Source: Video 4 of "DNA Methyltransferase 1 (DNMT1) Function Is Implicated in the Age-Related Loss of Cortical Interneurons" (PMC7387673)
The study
The authors study the DNA-methylating enzyme DNMT1 in ageing mouse cortical interneurons. In cultured cells they also test whether DNMT1 influences endosome transport and lysosomal degradation.

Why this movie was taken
It is a live recording of a cultured cerebellar granule (CB) cell co-transfected with Dnmt1 siRNA and a CD63-GFP overexpression plasmid (label "DNMT1 siR CD63 OE"). Control siRNA cells were filmed separately. CD63-GFP, shown in grey, marks endosomal structures; the authors track them in the neurite-like processes. There is one panel. Frames are maximum projections of z-stacks over the whole cell (40x, ApoTome), 5 min apart, from "Start" to "20 min" (5 frames). Scale bar 10 µm. Which end of the view faces the cell body is not stated.

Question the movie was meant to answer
How do CD63-GFP-positive structures move along the process of a Dnmt1 siRNA-treated cell, in which directions and at what speed?

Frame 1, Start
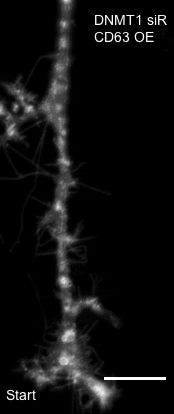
The process of this cultured cerebellar granule cell carries CD63-GFP, a tetraspanin that normally sits mainly in late endosomes, multivesicular bodies and lysosomes, with some at the plasma membrane. In neurons generally, kinesins and dynein haul these organelles along microtubules, often with reversals and pauses, delivering cargo for degradation or for fusion with the surface. The experiment asks how the carriers move when Dnmt1 has been targeted by siRNA. DNMT1 probably acts indirectly, through expression of trafficking genes, and this movie alone cannot show a difference from control.

At the start, the shaft holds a chain of CD63-positive puncta, while two especially bright compartments occupy the widened, branching region. One is round with a brighter rim, about 1.5 µm across, as expected if CD63 lines the limiting membrane of a swollen endosome; the other is lumpier, probably several organelles packed together. Overexpression itself may enlarge or cluster them. Fainter CD63 outlines side branches and fine filopodia, suggesting that some has reached the plasma membrane. The splayed, filopodia-rich region could be a growth-cone-like ending or a branch point, so I cannot yet call any direction anterograde. Sampling every 5 min will reveal net displacement, but miss fast runs and reversals.

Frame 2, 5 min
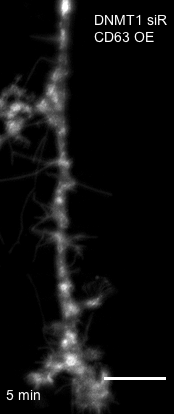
CD63 carriers begin to part in opposite directions while the neurite's endings reshape. The shaft punctum nearest the splayed region lies about 1 µm closer to it, whereas an equally bright punctum midway along the shaft lies about 1 µm farther from it. If both matches hold, each averages roughly 0.2 µm/min net, far below the 1.8 µm/s measured for dynein-driven axonal endosomes in other neurons (PMC4674899), which suggests tethering, pauses or cancelling runs. At the far end of the shaft, beyond the side-branch junction, a very bright CD63 body that lay almost wholly outside the view shifts in by about 1.5 µm or more; it may be an endosome cluster or a swelling carried along with the cytoplasm.

The round compartment shifts about 1 µm, mostly across the process, so the reshaping cytoplasm may simply have carried it. Its lumpy neighbour now resolves into a compact punctum beside a looser mass, supporting a cluster of organelles.

The club-like arm at the splayed end opens into a broad, fringed sheet, and the nearby side branch trades its long extension for a fan of fine filopodia, probably through actin turnover. Both resemble growth-cone behaviour, but filopodia also stud the shaft, so they do not by themselves mark the distal end.

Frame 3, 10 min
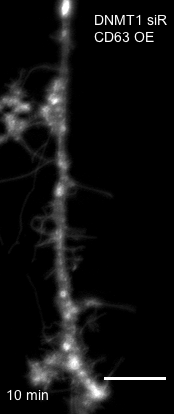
The shaft beyond the side-branch junction is emptying and narrowing while CD63 gathers at the junction. That stretch has shrunk from about 2.7 µm across at Start to 1.8 µm and lost about a third of its CD63, as one bright body forms in the junction. The swelling's edge has slid about 4 µm toward the splayed region, and a curved filopodium rooted beside it slides the same way, so membrane and cytoplasm probably moved together rather than single endosomes being hauled. The very bright body farther out remains.

The mid-shaft punctum moves a further 1.5 µm or so away from the splayed region, its second step in that direction, while the nearest shaft punctum, now a small ring as expected of a CD63-lined endosome, again comes about 1 µm closer. Opposite net transport within one process is now the simplest reading. The round compartment and its compact neighbour shift about 0.6 and 0.8 µm, and the looser mass has faded, so its organelles may have dispersed or joined the neighbour.

The endings switch form: the sheet is again a narrow stalk with a CD63-rich tip, the opposite arm fans out, and the side branch regains one long extension. Local cycles of actin protrusion and retraction would explain this. The brighter tip could hold arriving endosomes or membrane gathered into a smaller area.

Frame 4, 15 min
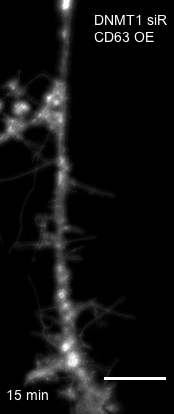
The mid-shaft carrier takes a third step away from the splayed region, about 2 µm, while the large compartments slow down. Its CD63 signal is now elongated, as expected of a stretched or paired organelle. Three steps in one direction, with total brightness roughly kept, make a single travelling carrier more likely than chance matches, though fusion or splitting remains possible. Its net rate over 15 min is about 0.3 µm/min. Whether this is retrograde depends on which end faces the cell body, which the movie does not show.

The ring-like shaft endosome stalls, weakening its steady approach; tethering or balanced motors could hold it. The round compartment shifts only about 0.5 µm and its compact neighbour less. The round one looks mottled, so it may be a multivesicular body or several packed organelles.

Beyond the side-branch junction the shaft narrows further, to about 1.3 µm, keeping one clear punctum that has not moved since 5 min, and the very bright body at its far end draws back about 1 µm. The junction gains CD63 and now shows several bright bodies, continuing the redistribution.

The arm with the CD63-rich tip spreads into a broad, dim sheet as its partner collapses from a fan into a narrow spike. The tip dims on spreading and leaves no obvious large puncta, so its brightness probably came mostly from gathered membrane.

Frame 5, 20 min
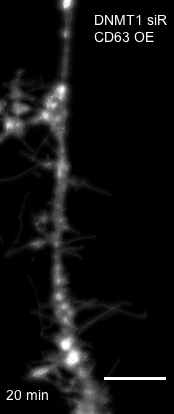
CD63-positive membrane condenses at the side-branch junction and in the two large compartments by the splayed end. At the junction, a bright elongated body forms on the shaft side where only diffuse CD63 lay before, beside a cluster and a compact body at the branch base. The nearest earlier bright punctum is about 2 µm away, but local clustering, fusion or a change of focus explains the body at least as well as one travelling carrier. The junction has gained nearly half its starting CD63, about as much as the shaft beyond it has lost, so material from that shaft has probably collected here. In Drosophila dendrites, endosomes sit at most branch points and help seed microtubules there (PMC7067398); whether this junction works similarly is a guess.

The round compartment and its neighbour hold their spacing, each shifting under 0.5 µm, but both brighten and their cores saturate. They may be gathering CD63 membrane or packing together in depth. The ring-like shaft endosome moves mainly sideways with the shaft. The mid-shaft carrier sits only slightly farther from the splayed region and merges with signal at a filopodium base, so its run has slowed or can no longer be followed.

The spike-like arm condenses into a bright club as the broad sheet narrows, again suggesting local membrane gathering. Filopodia occur along the shaft as well as at the endings, so anterograde and retrograde stay unassigned.

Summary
CD63-GFP-loaded endosomal organelles occupy a neurite whose surface is being rebuilt by filopodia and lamella-like sheets. In neurons generally, kinesins and dynein haul such organelles along microtubules, while actin and membrane tethers can hold them in place. Here most large compartments stay nearly parked. The round compartment in the splayed region moves about 1 µm by 5 min, then in steps of about 0.6 µm or less. Its neighbour draws closer, the gap shrinking from about 4 µm at Start to 2.5 µm at 15-20 min, and both brighten. A ring-like shaft endosome creeps about 2 µm toward them by 10 min, then largely stalls, while a mid-shaft carrier moves the opposite way. A very bright body enters at the far end of the shaft by 5 min, then draws partly back. Between it and the side-branch junction the shaft narrows and loses half its CD63 as the junction fills. Meanwhile the arms alternate between sheets, spikes and clubs, probably through actin turnover, and their brightness rises and falls as membrane gathers and spreads.

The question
The movie answers this partly. CD63 structures show small net displacements in both directions, relative to the splayed region. The ring-like endosome approaches it by about 2.4 µm in 20 min (0.1 µm/min, mostly Start to 10 min). The mid-shaft carrier retreats in successive steps of about 1, 1.5 and 2 µm from Start to 15 min (roughly 0.3 µm/min); its 20 min position merges with neighbouring signal. In the study's other Dnmt1 siRNA recording, two bright shaft puncta also move away from the wider end, by 5-6 µm in 20 min, a similar rate. These are net rates from tentative matches; 5 min sampling hides motor-speed runs and reversals. Anterograde and retrograde cannot be assigned from this movie. The two control recordings show processes of quite different shape, so these four cells cannot by themselves establish DNMT1's effect.

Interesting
First, the shaft beyond the side-branch junction thins progressively from about 2.7 to 1.1 µm and loses half its CD63, while the junction gains a similar amount. A swelling's edge and a filopodium rooted near it slide about 4 µm toward the junction, so bulk membrane flow or retraction probably contributed, not only motor transport. The redistribution is clear; its cause, perhaps tension or light stress, is unknown. A cytosolic fill, a microtubule label and a low-light control would separate these.

Second, the two large compartments converge, hold their spacing and brighten. They may be preparing to exchange contents, or local contraction may have drawn them together. The convergence is fairly certain if their identities hold; any exchange is speculative. Photoactivating one compartment, with LAMP1 and LysoTracker labelling, would test it.

Third, a few long, thin filopodia, at least three, persist throughout while others loop, branch or vanish within 5 min. Stable ones may be adhered or contain microtubules. I am confident of the difference, not the reason. Imaging F-actin, tubulin and adhesion markers together would test this.

